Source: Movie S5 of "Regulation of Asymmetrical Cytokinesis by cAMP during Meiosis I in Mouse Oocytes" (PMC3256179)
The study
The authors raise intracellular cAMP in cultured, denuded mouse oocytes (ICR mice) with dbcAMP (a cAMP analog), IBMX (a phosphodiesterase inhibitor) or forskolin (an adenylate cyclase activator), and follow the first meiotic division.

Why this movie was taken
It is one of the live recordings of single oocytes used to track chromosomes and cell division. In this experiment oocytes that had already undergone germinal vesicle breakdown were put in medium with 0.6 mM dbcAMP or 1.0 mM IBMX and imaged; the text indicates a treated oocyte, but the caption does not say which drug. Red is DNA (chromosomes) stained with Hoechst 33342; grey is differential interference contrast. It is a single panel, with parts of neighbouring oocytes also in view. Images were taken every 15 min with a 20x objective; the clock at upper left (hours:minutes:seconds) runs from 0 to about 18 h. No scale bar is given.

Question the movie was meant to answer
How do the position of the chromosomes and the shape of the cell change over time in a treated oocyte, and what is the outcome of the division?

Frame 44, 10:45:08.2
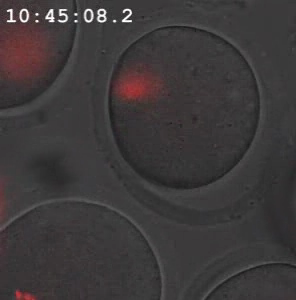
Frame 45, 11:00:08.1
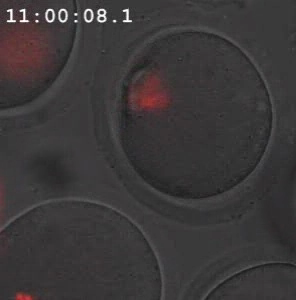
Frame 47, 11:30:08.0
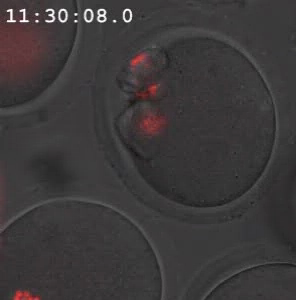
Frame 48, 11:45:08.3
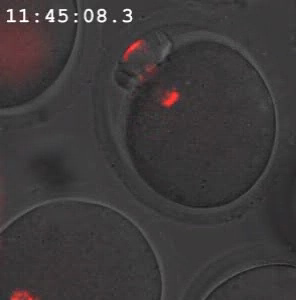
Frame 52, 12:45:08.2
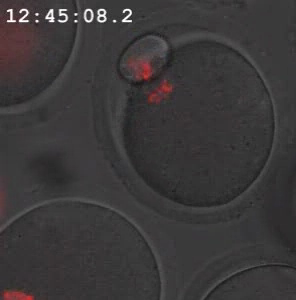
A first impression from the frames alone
The anaphase axis turns from oblique to perpendicular while one of two cortical lobes collapses. Frames: at 11:30 two lobes sit beside two chromosome sets with a cleft between; at 11:45 the inner lobe is smooth cortex, the inner set is a compact bar, and the line joining the sets has swung toward the perpendicular. Known work describes a similar two-bulge, one-collapses rotation in mouse meiosis II. Inference: a related symmetry-breaking step can run in meiosis I and rescue asymmetry after chromosomes have already separated.

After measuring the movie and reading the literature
Dividing egg's chromosome axis swings as one bulge flattens
In one filmed mouse egg, the line joining two separating chromosome groups swung from slanted to end-on to the cell surface within 15 minutes while one of two surface bulges flattened, but lagging chromosomes lay between the groups and the small cell later merged back.

Two tests the claim needs could not be run: depth imaging to separate rotation from tilt, and labelling of spindle, actin or myosin to test cause. One test came out against it: asymmetry was not rescued. The polar body is still there at 14:45 and has been resorbed by 15:00, with both chromosome groups back in one cell.

What is seen, in one event in one oocyte: the line joining outer and inner chromosomes lay 47±4 degrees from the cell radius at 11:30 and 6±4 degrees at 11:45, then stayed near zero. Projected separation barely changed (65.4 to 63.2 px), and the cell and its neighbour moved at most 0.5 px, so drift and simple foreshortening explain it poorly. Yet the inner set came into focus over the same frames, so some motion in depth is likely. Two lobes are visible at 11:30; the lower stands about 8 px above the cortex seen one frame before and after.

The description needs correcting. There are three chromatin masses, not two. The middle one sits in the cleft and stays at the polar-body neck: lagging chromosomes. The cleft is most simply a one-sided furrow, and the lower lobe may be only its raised shoulder. A control shows a transient fold beside its polar body with no chromosomes under it.

Counting limits the claim. Two lobes with chromosomes beside each, one collapsing, occur in 1 of 5 movies. A swing of the axis occurs in 2 of 5: here and in S3 (46, 25, 12, 10 degrees), which has one lobe, so lobe collapse is not required. S3's projected length doubled during its swing, which weakens it as support. Control S1 is ambiguous and ends near 30 degrees, not perpendicular. S2 and S4 divide symmetrically. Nothing ties the swing to cAMP; the paper's normal oocyte in Fig 5A also shows chromosomes side by side near the cortex in one still.

The paper already reports the shapes: Movie S5 is captioned as two simultaneous furrows that regressed sequentially, in two oocytes, and its text links regression to lagging chromosomes. Rotation in meiosis I is not mentioned in the passages read. The nearest opened paper, PMC8448345, establishes rotation with one retracting protrusion in meiosis II. For meiosis I, a 90 degree rotation has been proposed and questioned.

Verdict: a real swing in the image, a true rotation at about 70%, and an ordinary new example of a known kind. Mechanism is untested. One-minute 3D imaging of tubulin and F-actin in untreated meiosis I, with and without lagging chromosomes, would decide it.

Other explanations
(a) Projection: axis already perpendicular, only looked tilted. For: inner set blurred at 47, sharp at 48. Against: about 40 deg in-plane change with under 4% change in projected length. About 18%; a z-stack is needed and does not exist here. (b) Whole-cell roll within the zona. For: 7-16 px cell shift over 44-46. Against: at most 0.5 px over 46-49, and angle taken against the cell's own radius. About 10%. (c) Lower lobe is a bleb or shoulder raised by the furrow, not a chromatin-specific protrusion. For: low, one frame; S1 control shows a transient fold at frame 56 with no chromosomes under it; S2 and S4 cells bleb at cytokinesis; S3 swings with one lobe. Against: inner set lies directly beneath the lobe at 47. About 55%; this concerns the lobe only and can hold with a real swing. (d) Authors' reading: two simultaneous furrows that regress in sequence. Same shapes, no rotation; compatible.

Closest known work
Nearest opened: PMC8448345 (passages): meiosis II, two F-actin protrusions, one becomes PB2, the other retracts; furrow ingression plus chromatin attraction drives rotation. Same geometry; differs in being meiosis II with labelled spindle and 70 control oocytes. PMC3179692 (opened, passages): meiosis II, one-sided midzone furrow plus cap protrusion rotates the spindle; blebbistatin or ML-7 blocks it. PMC6168559 (opened, passages): says earlier work proposed a parallel meiosis I spindle rotating 90 deg after anaphase, and questions it; that reference could not be identified. PMC3690527 (opened, passages): Cdc42-GTP cap over segregating homologs in meiosis I; two protrusions in anaphase II. PMC7341875 (not opened, abstract): long spindles furrow deep before protrusion. PMC3256179 is the source. Left as new: one meiosis I example of the swing together with one lobe flattening; its two-furrow shape is already in the source.

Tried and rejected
Rejected: stage drift and duplicate frames; the two-set description; rescue of asymmetry. Not rejected: partial out-of-plane motion (red sharpness change). Not testable: drug specificity. S1 control gave about 62 deg at frame 54 (masses 18 px apart, perhaps parts of one ring), 12 at 56, then 30 and 32 at 57-58; its circle fit is poor, so it neither supports nor excludes a swing.

